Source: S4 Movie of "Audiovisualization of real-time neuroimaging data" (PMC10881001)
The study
The authors turn brain imaging recordings into color-coded movies with a soundtrack, so that several signals and the animal's behavior can be followed together.

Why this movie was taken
It is the example combining neural, hemodynamic and behavioral data. An awake Thy1-GCaMP6f mouse (calcium sensor in excitatory neurons) is head-fixed on a wheel it can walk on, and the dorsal cortex is imaged through thinned skull by wide-field optical mapping, about 10.4 Hz per signal. Top: infrared webcam views of the body (left) and the eye/pupil (right). Bottom left: neural activity (GCaMP6f); bottom right: cortical hemodynamics, from green and red reflectance. Both brain maps are reconstructions from 12 components, not raw images. Hue codes position only, front of the brain (top, red) to back (bottom, blue); brightness follows signal above a quiet baseline, and values below baseline are black. Soundtrack: piano for neural, violin for hemodynamics. Printed clock 0.0 to 60.0 s; no scale bar.

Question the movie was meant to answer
How do cortical neural activity and hemodynamics vary over space and time, and how do they relate to each other and to the mouse's spontaneous behavior?

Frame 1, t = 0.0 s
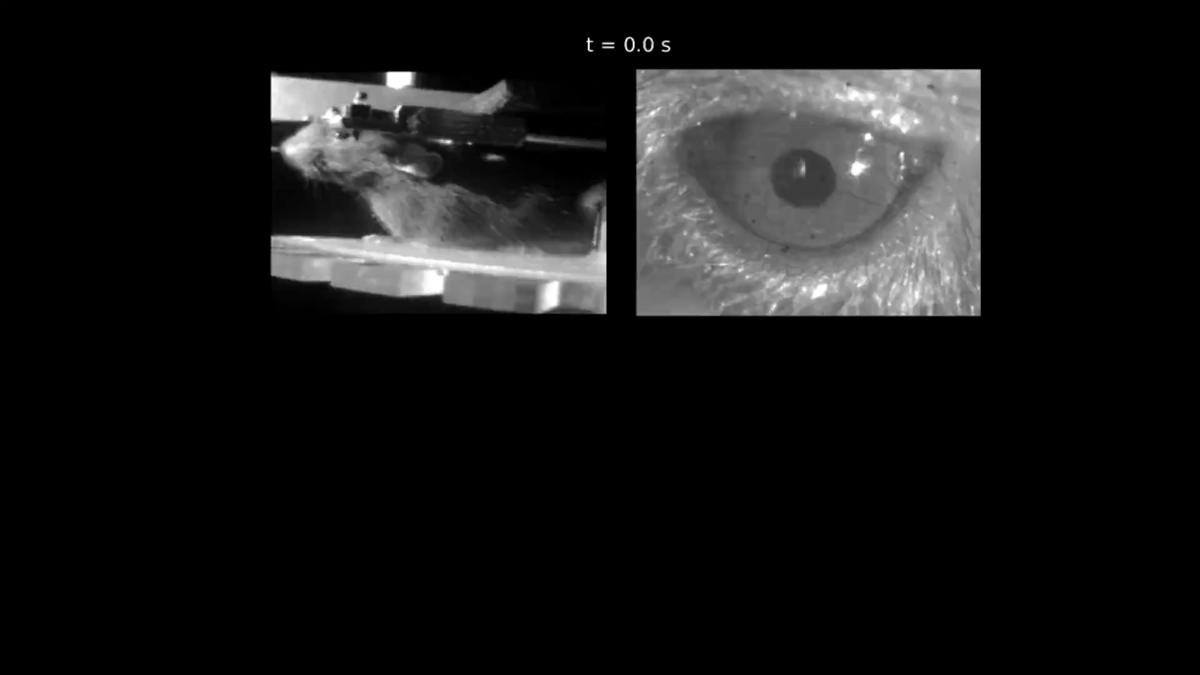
The awake mouse's dorsal cortex is a sheet of excitatory neurons fed by a dense bed of vessels, and this experiment follows both together with behavior. When Thy1-expressing pyramidal neurons fire, calcium enters and GCaMP6f brightens within a fraction of a second; the wide-field signal pools many cell bodies, dendrites and axons. Active neurons, with interneurons and astrocytes, also signal arterioles to dilate, and in other awake-mouse work the resulting rise in oxygenated blood lags by about a second or so. Locomotion and arousal, driven partly by noradrenergic and cholinergic inputs, can shift both signals across the cortex, and pupil diameter roughly tracks that arousal. The movie asks how closely blood follows neurons, and how both follow spontaneous behavior.

At the start, the mouse is on the wheel with its eye wide open and its pupil at an intermediate size, spanning about a quarter of the eye opening, which fits quiet wakefulness with moderate arousal, though one frame cannot show whether it is walking. Both cortical maps are black, so neither calcium nor hemodynamics exceeds the quiet baseline. That does not mean silent neurons or absent blood flow: ongoing firing and perfusion below the display threshold would look the same.

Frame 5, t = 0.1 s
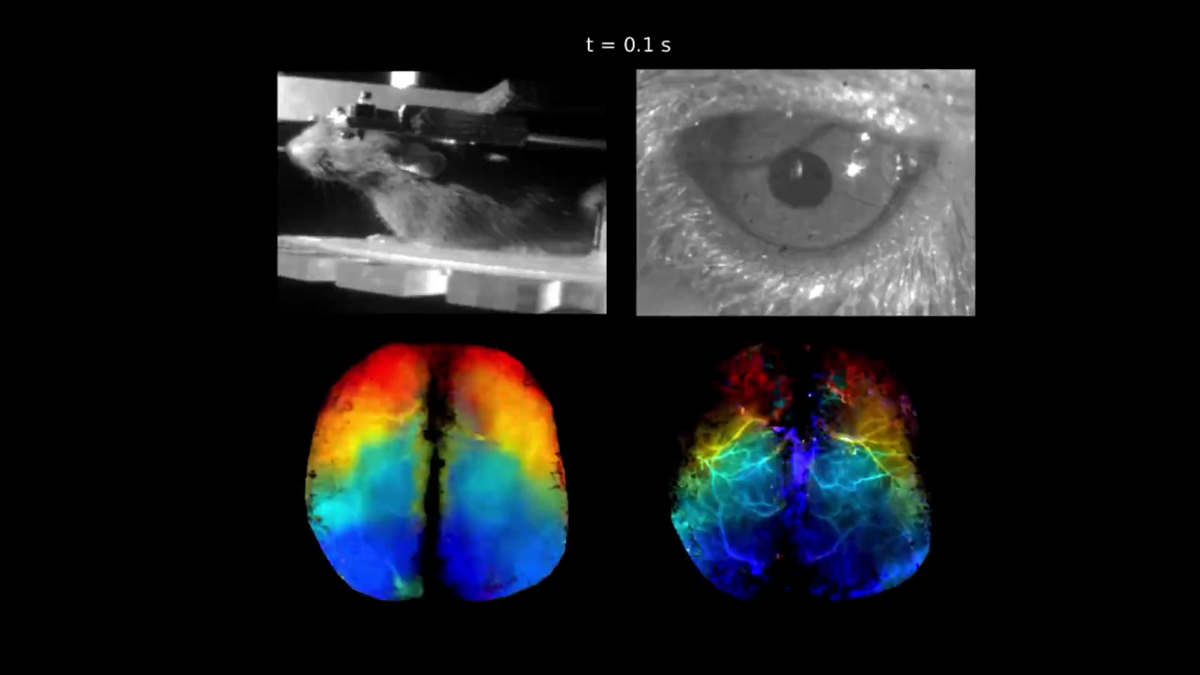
The cortex already carries widespread activity: GCaMP6f calcium is above baseline through both hemispheres, from frontal motor areas to posterior visual areas, so large populations of excitatory neurons are active together. The hemodynamic signal is patchier, strongest along branching surface vessels over the middle of the cortex and weaker frontally. Those vessels hold much of the blood, so their volume or oxygenation changes stand out, though arteries and veins cannot be told apart here. The dark midline in the neural map probably marks the large sinus, where blood and sparse underlying cortex hide calcium.

This is not a sudden onset. Vessels cannot go from baseline to this state in 0.1 s, so the black maps at t = 0.0 s, which I read as sub-baseline signal, were more likely an unfilled first frame. Pupil size and posture are essentially unchanged, giving no sign of an arousal surge; a curved line now crossing the eye is probably a whisker, hinting at a small facial movement. Neurovascular lag cannot yet be judged.

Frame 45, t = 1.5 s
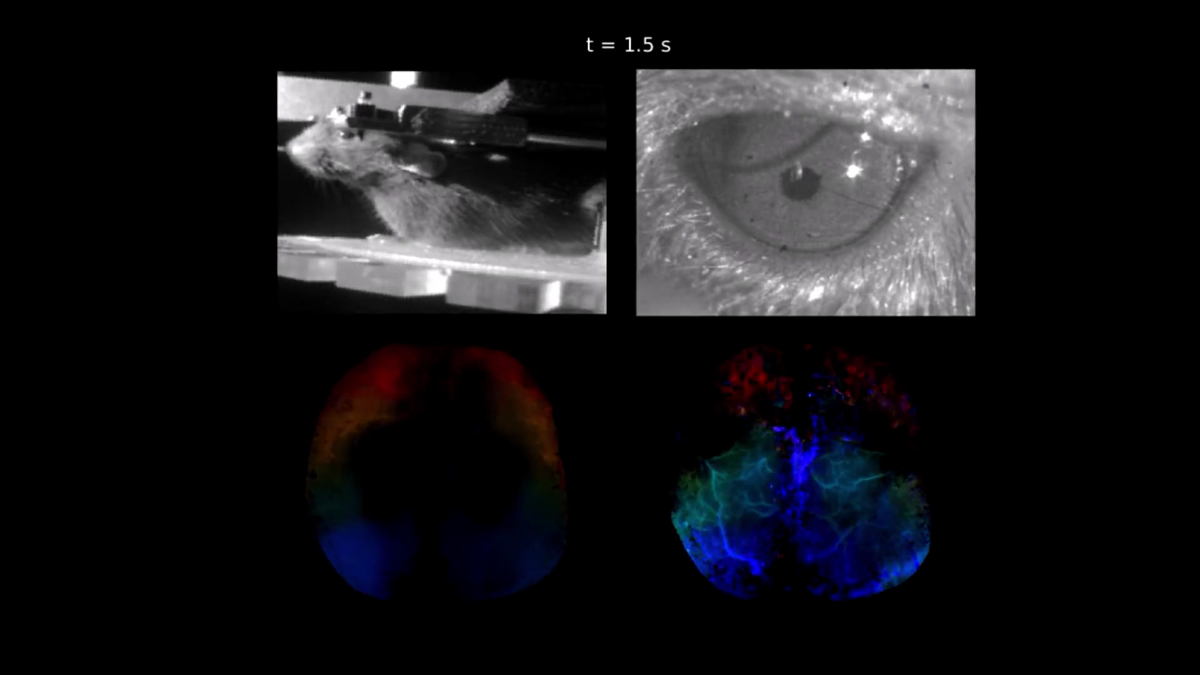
The excitatory network is leaving its initial high-activity state. GCaMP6f calcium falls across both hemispheres within about half a second, recovers slightly near 1 s, then drops again by 1.5 s. Central cortex, probably including medial motor and somatosensory areas, is now below baseline, while frontal, lateral and posterior visual areas keep weak activity. This bilateral pattern suggests a shared drop in drive, though settling of the signal at recording onset could contribute.

The vessels hold their signal longer: central and frontolateral blood dips by about a third near 0.8 s, is back by 1.2 s, and only then fades by 1.5 s, especially in the band behind the frontal areas. The final fade comes about a second after the first calcium fall, which fits the expected neurovascular delay, but the dip and recovery come close to calcium's own dip and recovery, too early for that delay, so one sequence cannot prove coupling.

The pupil narrows by about 40%, mostly before 0.8 s, as the mouse holds its posture without walking. Falling arousal could explain this, but such rapid constriction may instead be a light reflex, perhaps to the imaging illumination.

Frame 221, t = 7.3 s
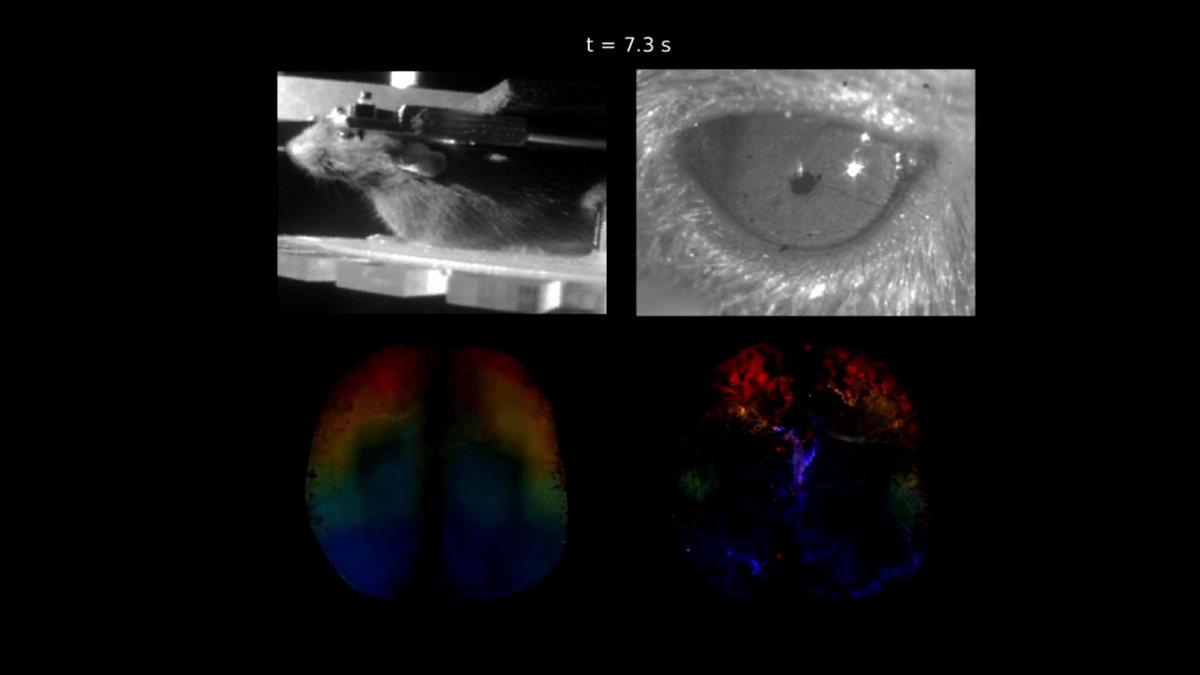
While the mouse holds still, the excitatory network fires in brief bilateral pulses, and blood follows some of them. GCaMP6f peaks across both hemispheres at 2.0 s, then in successively weaker, increasingly frontolateral pulses near 2.6, 3.6, 4.2 and 5.1 s, probably in motor and somatosensory areas. It falls almost wholly below baseline between the later pulses, including at 5.4 s. A cortex-wide pulse returns at 6.0 to 6.1 s, fades by 6.6 s, and a weaker one is present at 7.1 to 7.3 s. With no posture change or walking, this looks like spontaneous resting activity; similar bilateral fluctuations, prominent in anterior cortex, occur in other resting mice [PMC10592480].

The vessels are near their minimum at the 2.0 s pulse, fill by 2.7 s, dim, refill by 4.5 s and peak again near 5.3 s, then brighten weakly at 6.4 s and fade outside frontal areas by 7.3 s. Over this quiet stretch blood follows calcium best at about 0.7 s, a plausible neurovascular delay, though only moderately, and the strong blood near 5 s follows weak calcium. Since hemoglobin absorbs GCaMP6f light, incomplete correction could deepen the dips between pulses.

The pupil keeps shrinking, so no sustained arousal surge drives these pulses. A whisker leaves the eye by 7.3 s, hinting at a small facial movement.

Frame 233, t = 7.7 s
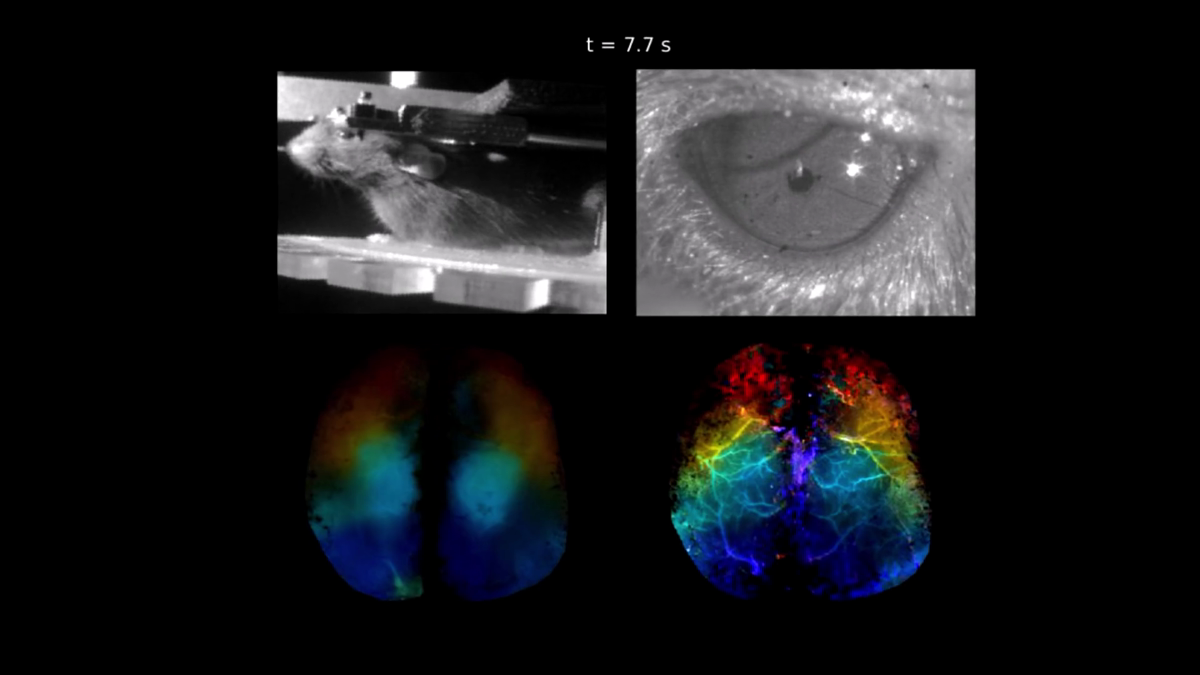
A brief bilateral burst of excitatory activity comes with a small movement of the mouse, starting slightly ahead of it. GCaMP6f jumps by 7.4 s, peaks near 7.5 s and falls steeply by 7.7 s, lasting longest in paired medial central-to-posterior areas, probably hindlimb and trunk somatosensory cortex. The flank stirs at 7.5 s and the wheel turns slightly at 7.6 s, as a whisker crosses the eye again. Calcium thus leads by one to two tenths of a second, which favors motor drive starting the burst, with limb or trunk feedback adding to it, provided cameras and brain maps are synchronized that well. The pupil stays small, giving no evidence of a strong arousal response yet.

The hemodynamic signal spreads along surface vessels from 7.5 s and keeps rising at 7.7 s as calcium falls. That is very early for dilation caused by this burst: it may answer the weaker pulse near 7.1 s, or reflect movement-related blood shifts or brain motion. Rising hemoglobin absorption could also exaggerate the calcium fall.

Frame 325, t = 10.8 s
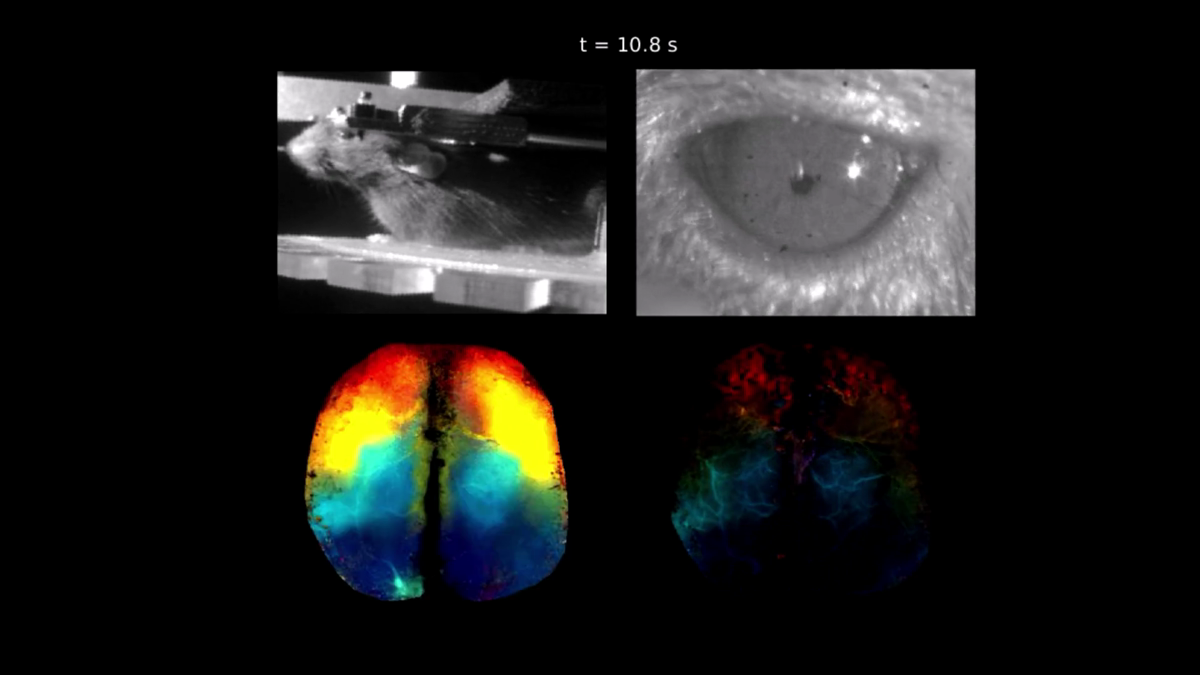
The cortex goes quiet, then excitatory activity ignites in both hemispheres, from front to back, as the mouse starts a facial movement. GCaMP6f is below baseline by 8.2 s, returns only in weak pulses at 9.5 s, mainly frontolaterally, and 10.2 s, then rises in frontolateral cortex from 10.5 s. It reaches limb, trunk and posterior cortex only at 10.7 to 10.8 s, when it is strongest in probable motor and face or forelimb somatosensory areas. The whisker leaves the eye at 10.6 s and the fur around it blurs by 10.7 s, while flank and wheel hardly move. The anterior start, about a tenth of a second before visible facial movement, fits motor drive, with sensory feedback probably adding to it. The pupil is still small.

The hemodynamic signal outlasts the 7.5 s burst through 8.2 s and fades by 9.8 s, compatible with a short neurovascular delay. Its weak refill at 10.3 s comes about 0.8 s after the 9.5 s calcium pulse, so coupling could explain that too, though breathing-related blood shifts or brain motion may contribute. It then falls as calcium surges, and faint vessel traces in the calcium map suggest residual hemoglobin or motion effects.

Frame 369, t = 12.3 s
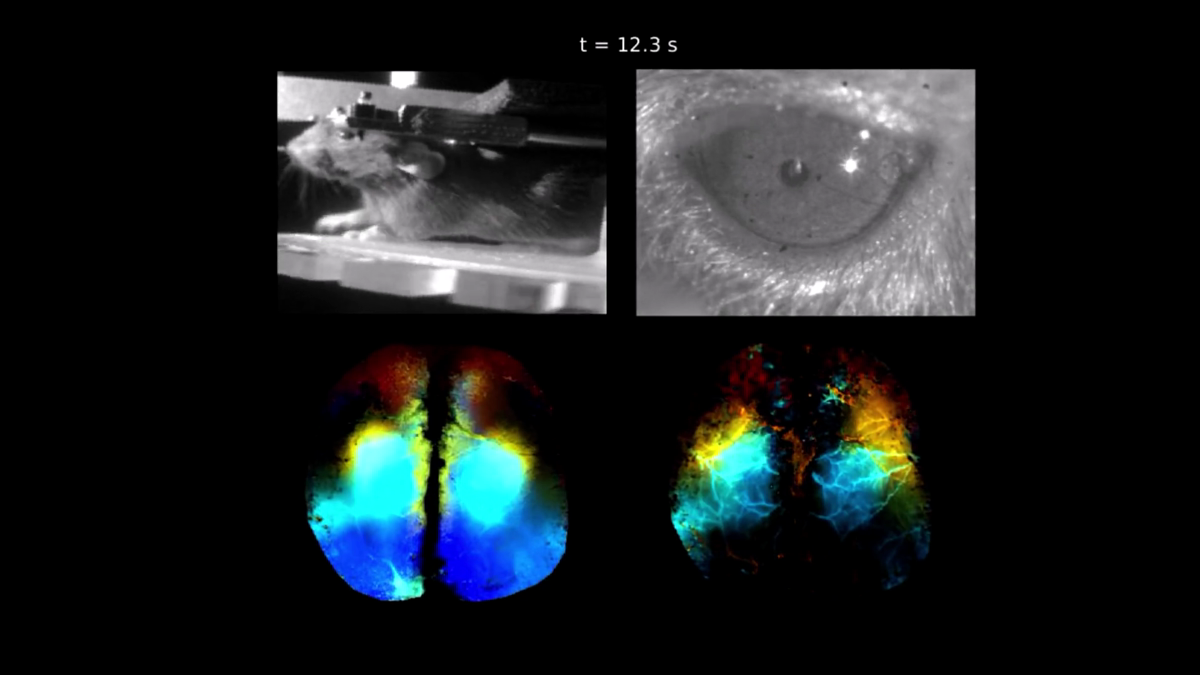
The mouse moves from facial movement into a whole-body one, and cortical activity shifts from frontolateral to limb and trunk territory. Paired medial central areas, probably limb and trunk somatosensory cortex, brighten in GCaMP6f by 11.0 s, while the wheel is still nearly stationary; by 11.5 s the wheel is turning, and by 12.3 s the trunk has lowered and the forepaws reach forward. Motor preparation may therefore start this activity, with limb feedback and posterior (visual and probably retrosplenial) recruitment sustaining it. Frontolateral calcium collapses by 11.8 s. The pupil enlarges slightly from about 11.5 s, suggesting modestly rising arousal.

Blood now follows in matching places: the frontolateral band fills from 11.3 s and is strong by 11.8 to 12.0 s, then central cortex brightens by 12.3 s, each roughly a second after its calcium rise. This supports local neurovascular coupling better than the earlier cycles, although hemoglobin absorption may deepen the frontolateral calcium fall. Posterior cortex shows little hemodynamic rise so far, despite strong calcium.

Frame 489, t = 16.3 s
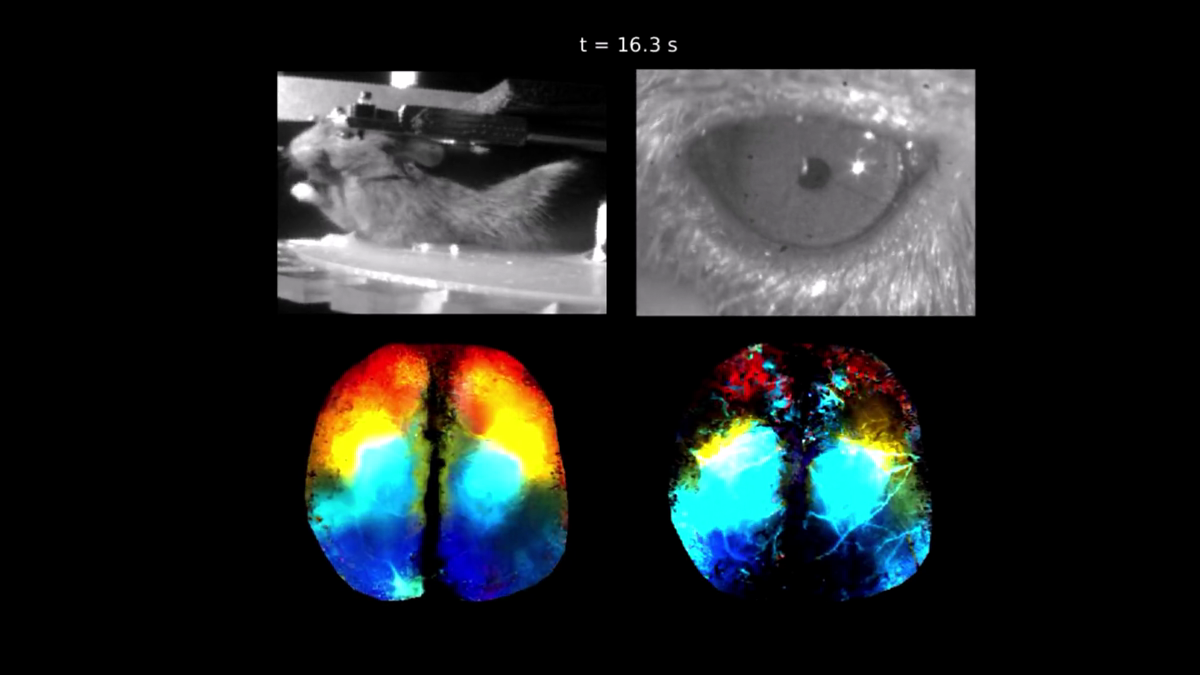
The mouse switches from whole-body movement to bringing its forepaws to its face, probably grooming, and excitatory activity expands from limb and trunk cortex into frontolateral territory. Medial central calcium stays high through 14.3 s while the wheel turns and then slows, with a brief cortex-wide flare at 13.4 s, and the frontal and posterior signals weaken by 14.9 s. As the eye swings at 15.1 s and the forepaws lift from 15.3 s, GCaMP6f surges bilaterally over probable motor and forelimb or face somatosensory areas. It remains strong there at 16.3 s as central activity eases, consistent with motor drive plus touch and limb feedback. The pupil has widened steadily through the movement and is about a third larger by 15 s than before it, so arousal has risen clearly.

Blood fills central cortex strongly by 12.9 s and stays high, and posterior cortex now joins, so its response was delayed rather than absent. Frontolateral, posterior and midline blood nevertheless drops within a few tenths of a second at both calcium surges, 13.4 and 15.5 s, then refills. The refill could be coupling, but the abrupt drops suggest motion, pressure or hemoglobin effects that may also exaggerate the calcium surges.

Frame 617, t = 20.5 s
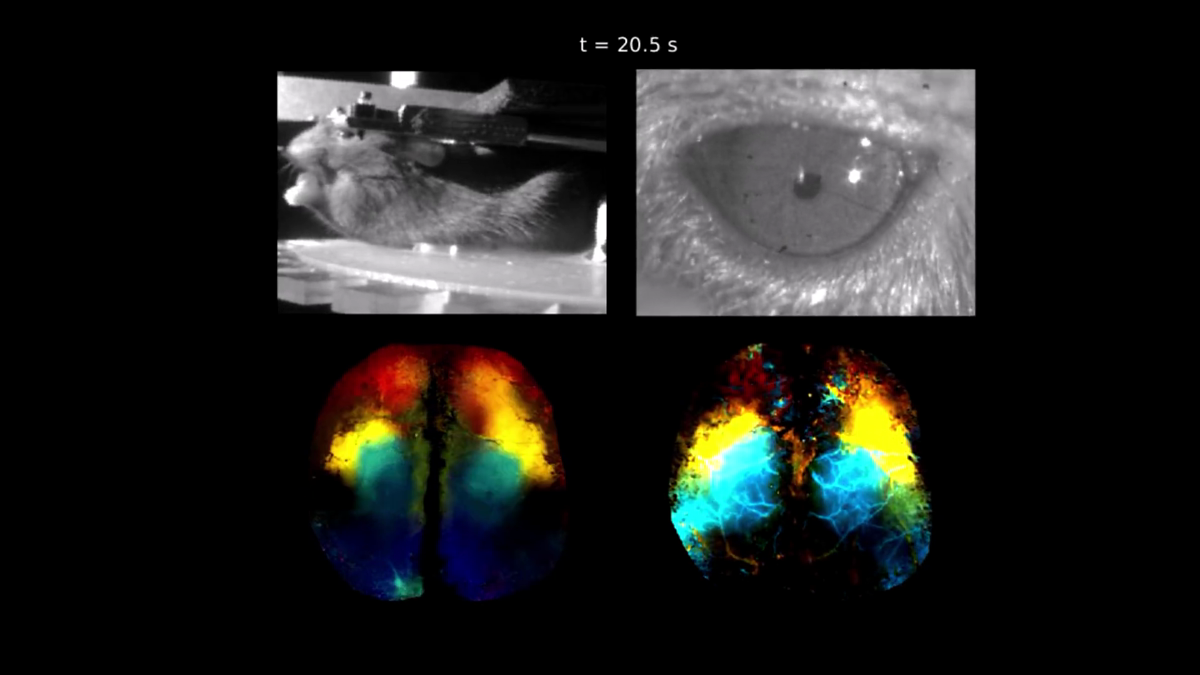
The mouse keeps its forepaws raised to its face, shifting them between moments while the wheel stays almost still. This sustained forelimb and facial behavior, still probably grooming, holds excitatory activity in frontolateral motor and somatosensory cortex; in other mice grooming likewise selects the mouth and forepaw areas [PMC10592480]. GCaMP6f there wanes by 17.7 s, rebounds at 19.2 to 19.8 s and eases at 20.5 s, perhaps following bouts of paw or face movement. Limb and trunk cortex drops by 17.0 s and stays weaker, as expected once whole-body movement ends. The pupil narrows by nearly a fifth, so growing arousal is unlikely to sustain this.

Blood redistributes more slowly: frontolateral vessels fill progressively from 17.0 s and are strong at 20.5 s, while the central signal fades from about 18.4 s, one to two seconds after its calcium fell, leaving vessels distinct. This strengthens the case for local coupling, with vessels smoothing brief neural changes. Posterior calcium's return at 19.2 s brings no clear blood rise, and opposite frontolateral changes at 20.5 s may partly reflect hemoglobin absorption.

